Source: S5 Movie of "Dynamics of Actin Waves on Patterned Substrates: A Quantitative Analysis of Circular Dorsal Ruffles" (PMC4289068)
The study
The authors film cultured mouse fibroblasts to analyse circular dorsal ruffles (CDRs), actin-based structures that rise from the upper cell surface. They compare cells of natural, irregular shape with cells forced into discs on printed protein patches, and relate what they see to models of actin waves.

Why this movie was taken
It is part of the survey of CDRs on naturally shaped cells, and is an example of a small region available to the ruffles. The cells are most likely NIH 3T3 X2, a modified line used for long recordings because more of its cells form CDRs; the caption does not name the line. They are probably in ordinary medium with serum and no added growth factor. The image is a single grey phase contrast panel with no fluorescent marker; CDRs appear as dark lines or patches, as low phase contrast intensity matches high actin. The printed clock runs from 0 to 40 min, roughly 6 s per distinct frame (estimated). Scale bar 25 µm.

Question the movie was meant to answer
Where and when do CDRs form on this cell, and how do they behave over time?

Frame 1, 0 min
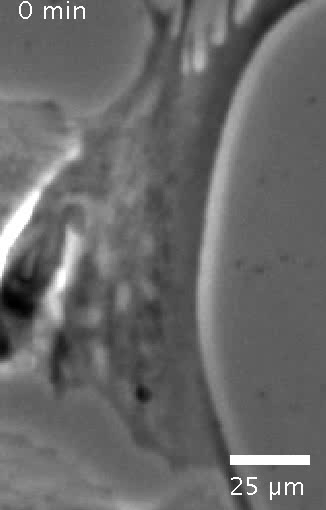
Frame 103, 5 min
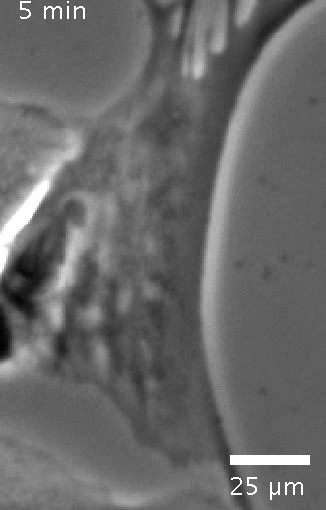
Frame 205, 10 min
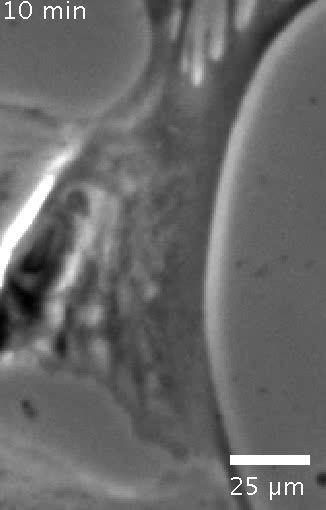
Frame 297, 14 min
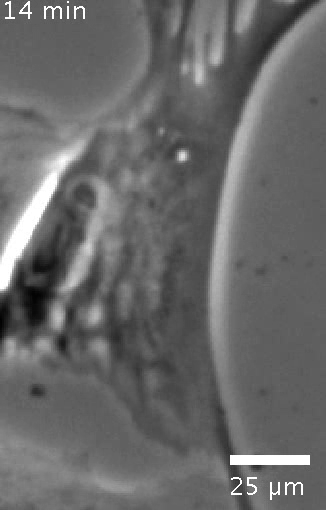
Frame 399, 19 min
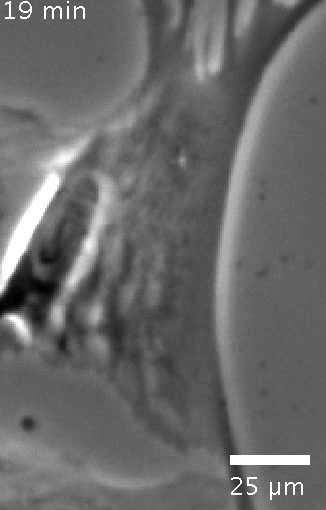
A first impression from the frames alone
The neck fires CDRs with clock-like regularity and no known growth-factor pulse. The frames show eight CDRs in one patch. The noted starts (about 0.5, 5.6, 11, 16.6, 21, 26, 31.5 and 37 min) give gaps of about 4.4 to 5.6 min, with no skipped beat. The rest phase is only 1 to 2 min. In an excitable cortex that must wait for random triggers, the waiting time would add scatter to each gap (established modelling logic). The narrow spread therefore favours a locally oscillatory patch, or one so close to threshold that it fires as soon as it recovers (inference). The background gives no reason for a 5 min rhythm.

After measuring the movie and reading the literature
Regular actin ruffle pulses, already plotted by authors
In one filmed fibroblast a small patch raised an actin ruffle about every five minutes, eight times in 41 minutes with no missed beat, but the authors already plotted this rhythm from this very movie, and its cause remains untested.

What is not tested comes first: nothing in these movies perturbs the cell, so the cause of the rhythm is open, and there is one cell with seven gaps.

The rhythm itself is real. On the narrow upper part of this fibroblast a small dark patch spreads into a disc roughly 20 µm across, darkens, closes and fades. It does so eight times in 41 minutes with no skipped beat. Starts are 4.4 to 6.1 min apart, mean 5.26, SD 0.62, coefficient of variation 0.12, and nine of nine detection settings agree on eight events. The darkness signal repeats at 5.2 min and its multiples. Cell-body regions, cell-free background and a sharpness measure do not follow it, and the printed clock is uniform, so focus, lamp or editing artefacts are unlikely. Some details of the first reading were off: the quiet phase is about 2 to 3.6 min, not 1 to 2, and the starting point wanders by roughly 10 µm.

No other opened movie shows such regular firing of one patch (0 of 5). S1, the paper's other narrow-region example, fires four times with gaps near 5.7, 9.4 and 10.4 min. S14, a disc-shaped cell, has travelling pulses with a weak recurrence near 5.5 min. S4 has a few large ruffles, and S11 and S12 are too short.

Regularity does not reveal the mechanism. If a fixed recovery time is followed by a random wait, seven gaps this even are common for mean waits of 0.6 to 1 min and rare at 2 min. A generic simulated excitable system just below threshold, with strong noise, gives this scatter about as often as noisy oscillators do. Long random waits are therefore disfavoured, but oscillator and near-threshold excitable patch are not separated. The first reader allowed both; the preference for oscillation is not supported.

The finding is in the source paper. Fig. 2A-C is this movie, with the eight dips plotted. The text describes periodic reappearance with a well-defined frequency that varies among cells. The Discussion gives 5-6 min intervals without added growth factor and weighs receptor renewal against a limit cycle without deciding. Disc cells average about 6 min, and serum helps but is not required. Elsewhere, RAB35-induced ruffles recur at one location about every 20 min. What remains is a scatter value from one chosen cell.

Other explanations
1. Receptor internalisation and renewal under constant serum sets the pace (the paper's first hypothesis): about 25%; it could itself be the slow inhibitor of the best explanation. For: ruffles close and bright vesicles are sometimes left behind. Against, per the authors: continuous re-appearance under PDGF is not reported. Untestable here.
2. Far-below-threshold patch with long random waits: under 5%. Against: P 0.016 at a 2 min mean wait. S1's longer, uneven gaps would fit it better, but that is another cell.
3. Outside 5 min disturbance (focus, heater, flow): about 2%. Against: background, sharpness and body regions lack the beat; incubation was held at 37 °C. No temperature or flow log exists to check.
4. Clock, splice or repeated-frame artefact: under 1%.
5. Chosen example: likely in part. The authors picked this cell for Fig. 2, and S1 is less regular. If the true CV were 0.20 or 0.25, seven gaps would look this regular 9% or 3% of the time.

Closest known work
Nearest: PMC4289068 (opened; source). Same cell, same trace, same rhythm, and both kinds of explanation. What is left as new is only an interval CV (0.12, 7 gaps, 1 cell) and the finding that it cannot separate the models.
PMC5902610 (opened, passages): RAB35-induced ruffles recurring at one location about every 20 min in mouse fibroblasts, called excitable and oscillating. Same kind, slower, different trigger.
PMC5481797 (opened, passages): same field's bistable front model of these ruffles; leaves periodic patterns under confinement out of scope and puts excitable pulses in another regime.
PMC5904302 (opened, passages): review; spacing in an excitable system includes refractory plus resting phases, and cells may sit nearer either state.
PMC4373947 (opened): correction of Fig. 2 only.
PMC3080874 (search listing only): curvature-driven wave model.

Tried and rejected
Region-mean intensity and its autocorrelation: found 5 of 8 events, replaced by the darkest few per cent of pixels. Gap-to-gap correlation 0.18 from six pairs: uninformative. Onset centres come from a crude difference image and are approximate. S1 was first measured with a hand-moved region, then again with a fixed region: nearly all settings give four onsets near 1.4, 7.1, 16.5 and 26.9 min; two add a spurious re-crossing near 28.4 and one misses the last; a pixel-difference detector gave extra false onsets and was dropped. S14 circular kymographs: autocorrelation maxima of only 0.06-0.10 at about 23-28 frames (4.5-5.5 min), weak and radius-dependent. My first draft gave the disc as about 15 µm; measured, it is mostly about 20 µm. Searches on noise-driven interval statistics returned nothing closer.

